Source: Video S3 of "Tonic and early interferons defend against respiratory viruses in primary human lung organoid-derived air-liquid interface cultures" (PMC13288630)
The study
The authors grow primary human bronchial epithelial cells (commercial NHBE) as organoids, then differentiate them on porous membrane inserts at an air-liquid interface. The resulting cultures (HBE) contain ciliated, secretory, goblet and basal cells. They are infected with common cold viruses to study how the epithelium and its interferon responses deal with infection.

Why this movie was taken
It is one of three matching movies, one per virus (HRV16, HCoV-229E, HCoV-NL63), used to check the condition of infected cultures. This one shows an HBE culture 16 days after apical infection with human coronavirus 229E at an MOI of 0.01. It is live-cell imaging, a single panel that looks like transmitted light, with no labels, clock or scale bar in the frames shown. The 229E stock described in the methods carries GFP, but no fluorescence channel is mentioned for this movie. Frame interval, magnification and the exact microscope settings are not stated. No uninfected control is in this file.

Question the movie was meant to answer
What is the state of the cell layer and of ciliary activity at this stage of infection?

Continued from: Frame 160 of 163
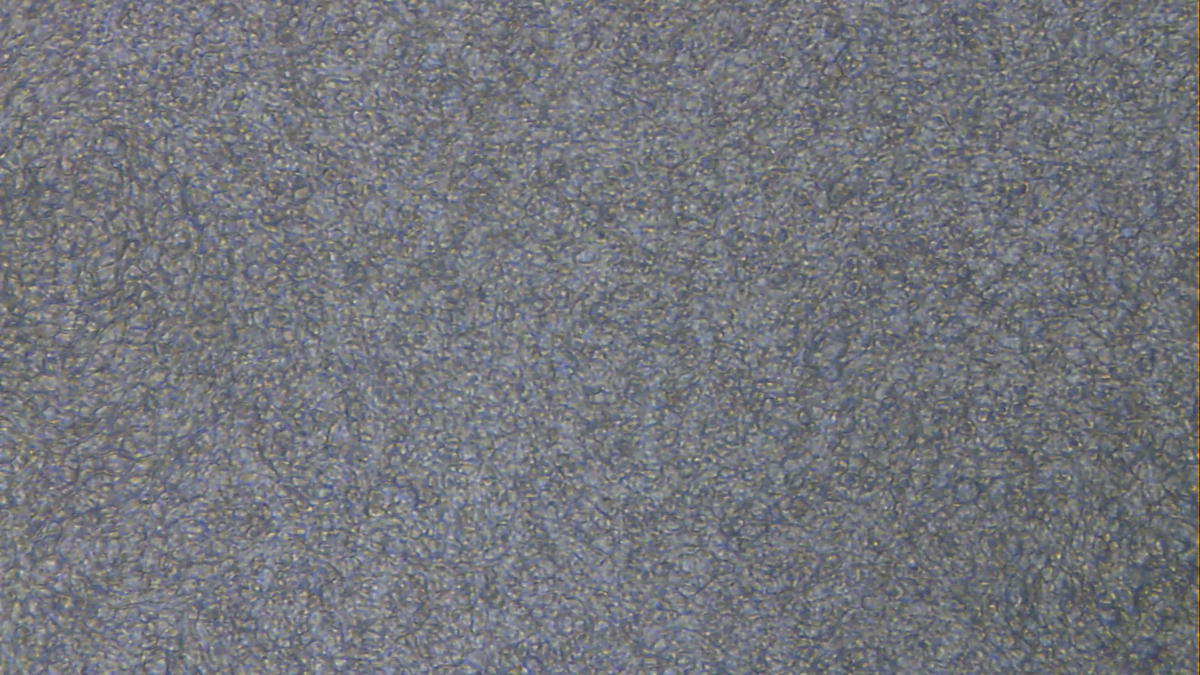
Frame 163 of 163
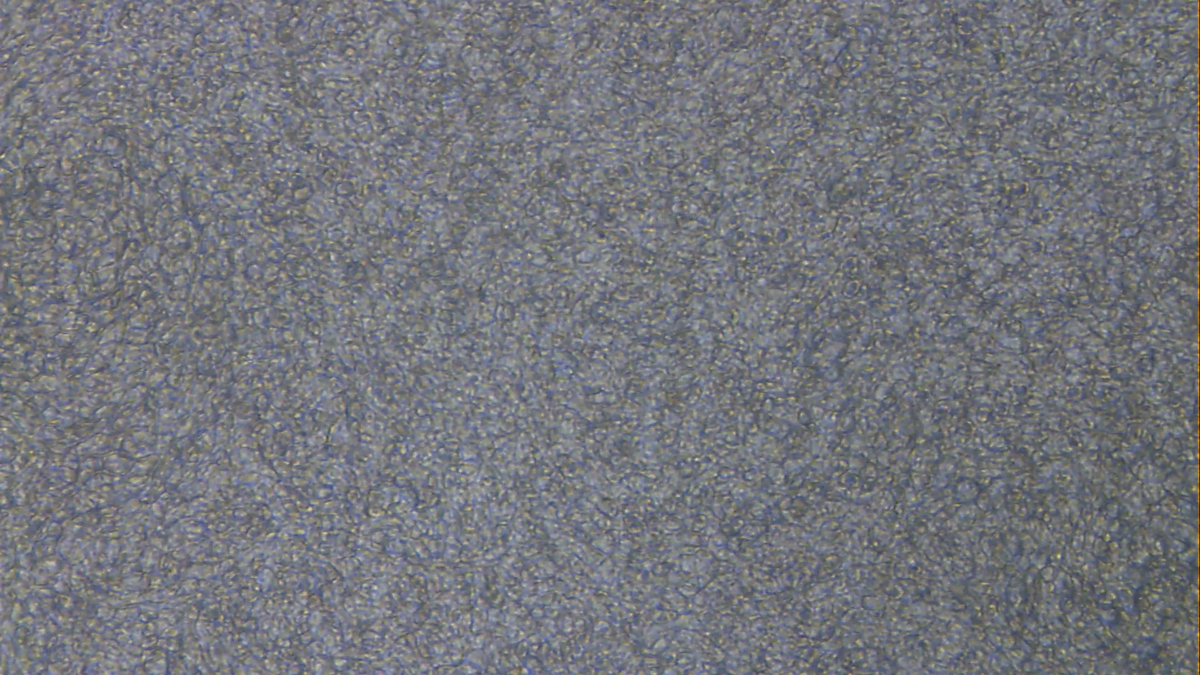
The movie ends as it began, with a continuous, attached sheet in this field 16 days after 229E was added, and with ciliated cells beating in it. Over the whole recording a steady, repeated rhythm can be picked out in about a quarter of the field, in small patches mostly a cell or two across. That is a minimum, since faint beating is lost in the fixed background. Whether these cells escaped infection, survived it or were renewed from basal cells cannot be read from this endpoint.

The authors' other movies support reading the flicker as cilia. Their movie of ciliary activity shows the same kind of rhythm, more strongly and at similar rates per frame, and the HRV16 and NL63 cultures show it too. In other work, NL63 enters through ACE2 and infects ciliated cells (PMC12456146), whereas 229E uses aminopeptidase N and HRV16 uses ICAM-1. The extent of beating should not be ranked between viruses from these single fields, because focus and contrast differ. An uninfected culture filmed the same way would be needed to say whether 229E reduced it.

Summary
A bronchial epithelium is renewed by basal cells and sealed by tight junctions. Secretory and goblet cells supply mucus, and ciliated cells beat to move it. In other work, 229E enters airway cells through aminopeptidase N and has been reported in ciliated and secretory cells (PMC12456146), and interferon from infected cells can protect their neighbours.

At frame 1, 16 days after infection, the cells form a continuous, tightly packed sheet in this field. From frame 1 to frame 163 they keep their outlines and neighbours, and none visibly rounds up, detaches or opens a gap. Throughout, ciliated cells beat: small patches, mostly a cell or two wide, flicker in place about every three to six frames, each at its own steady rate. No mucus or debris is carried across the sheet. Field-wide softening every 15 frames (for example frames 46, 76 and 121) is video compression, not a change in beating.

The layer has therefore lasted to day 16 with working cilia, whether by tolerating, containing or repairing damage. Elapsed time is unknown but probably only seconds, so slow shedding or repair would be missed.

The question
The movie answers both parts, within limits. Frames 1, 46, 85, 121 and 163 show the same continuous, attached layer, so gross destruction in this field at day 16 is unlikely. Barrier function, cell types and infection remain untested.

Cilia are active. A repeated rhythm is detectable in about a quarter of the field, keeps its rate from the first half to the second, and vanishes when the frame order is scrambled. The authors' movie of ciliary activity shows the same kind of rhythm more strongly. If the recording ran at about 30 frames per second, which is a guess, most patches beat at roughly 5 to 10 Hz, within the 5 to 17 Hz reported for nasal cultures at 37 °C (PMC12193728). The movie does not show the shape of the stroke, mucus transport, or how many cilia were present before infection. With no uninfected control filmed the same way, neither a loss nor full preservation of beating can be attributed to 229E.

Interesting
1. Neighbouring patches beat at different rates, and the rhythm is seldom shared beyond a few cells. This could be the normal local coordination of cultured cilia, uneven mucus load, or uneven ciliation after infection. I am confident of the mosaic, but not of its cause. High-speed imaging with acetylated tubulin and viral protein staining, compared with uninfected cultures, would separate these.

2. At three larger rounded outlines, small refractile bodies brighten, shift along the rim and fade over tens of frames (for example frames 22 to 85 and 71 to 141). They could be mucus or debris stirred by nearby cilia, or the contents of goblet or swollen cells. I am fairly sure of the movement, but unsure what moves. Staining for MUC5AC, junctions and viral protein would help.

3. Darker patches, each spanning many cells, stay fixed throughout. They could mark uneven layer thickness, cell density or past repair, but membrane or lighting effects are possible. Confidence in a biological cause is low. Confocal sections with KRT5 and acetylated tubulin would test this.

4. Toward one side of the field, some outlines look larger and seem to follow curved paths. This could record earlier collective movement during culture growth or repair, since no cells migrate here. Confidence is low. Junction staining with measurement of cell area and orientation, plus time-lapse over days after infection, would test it.

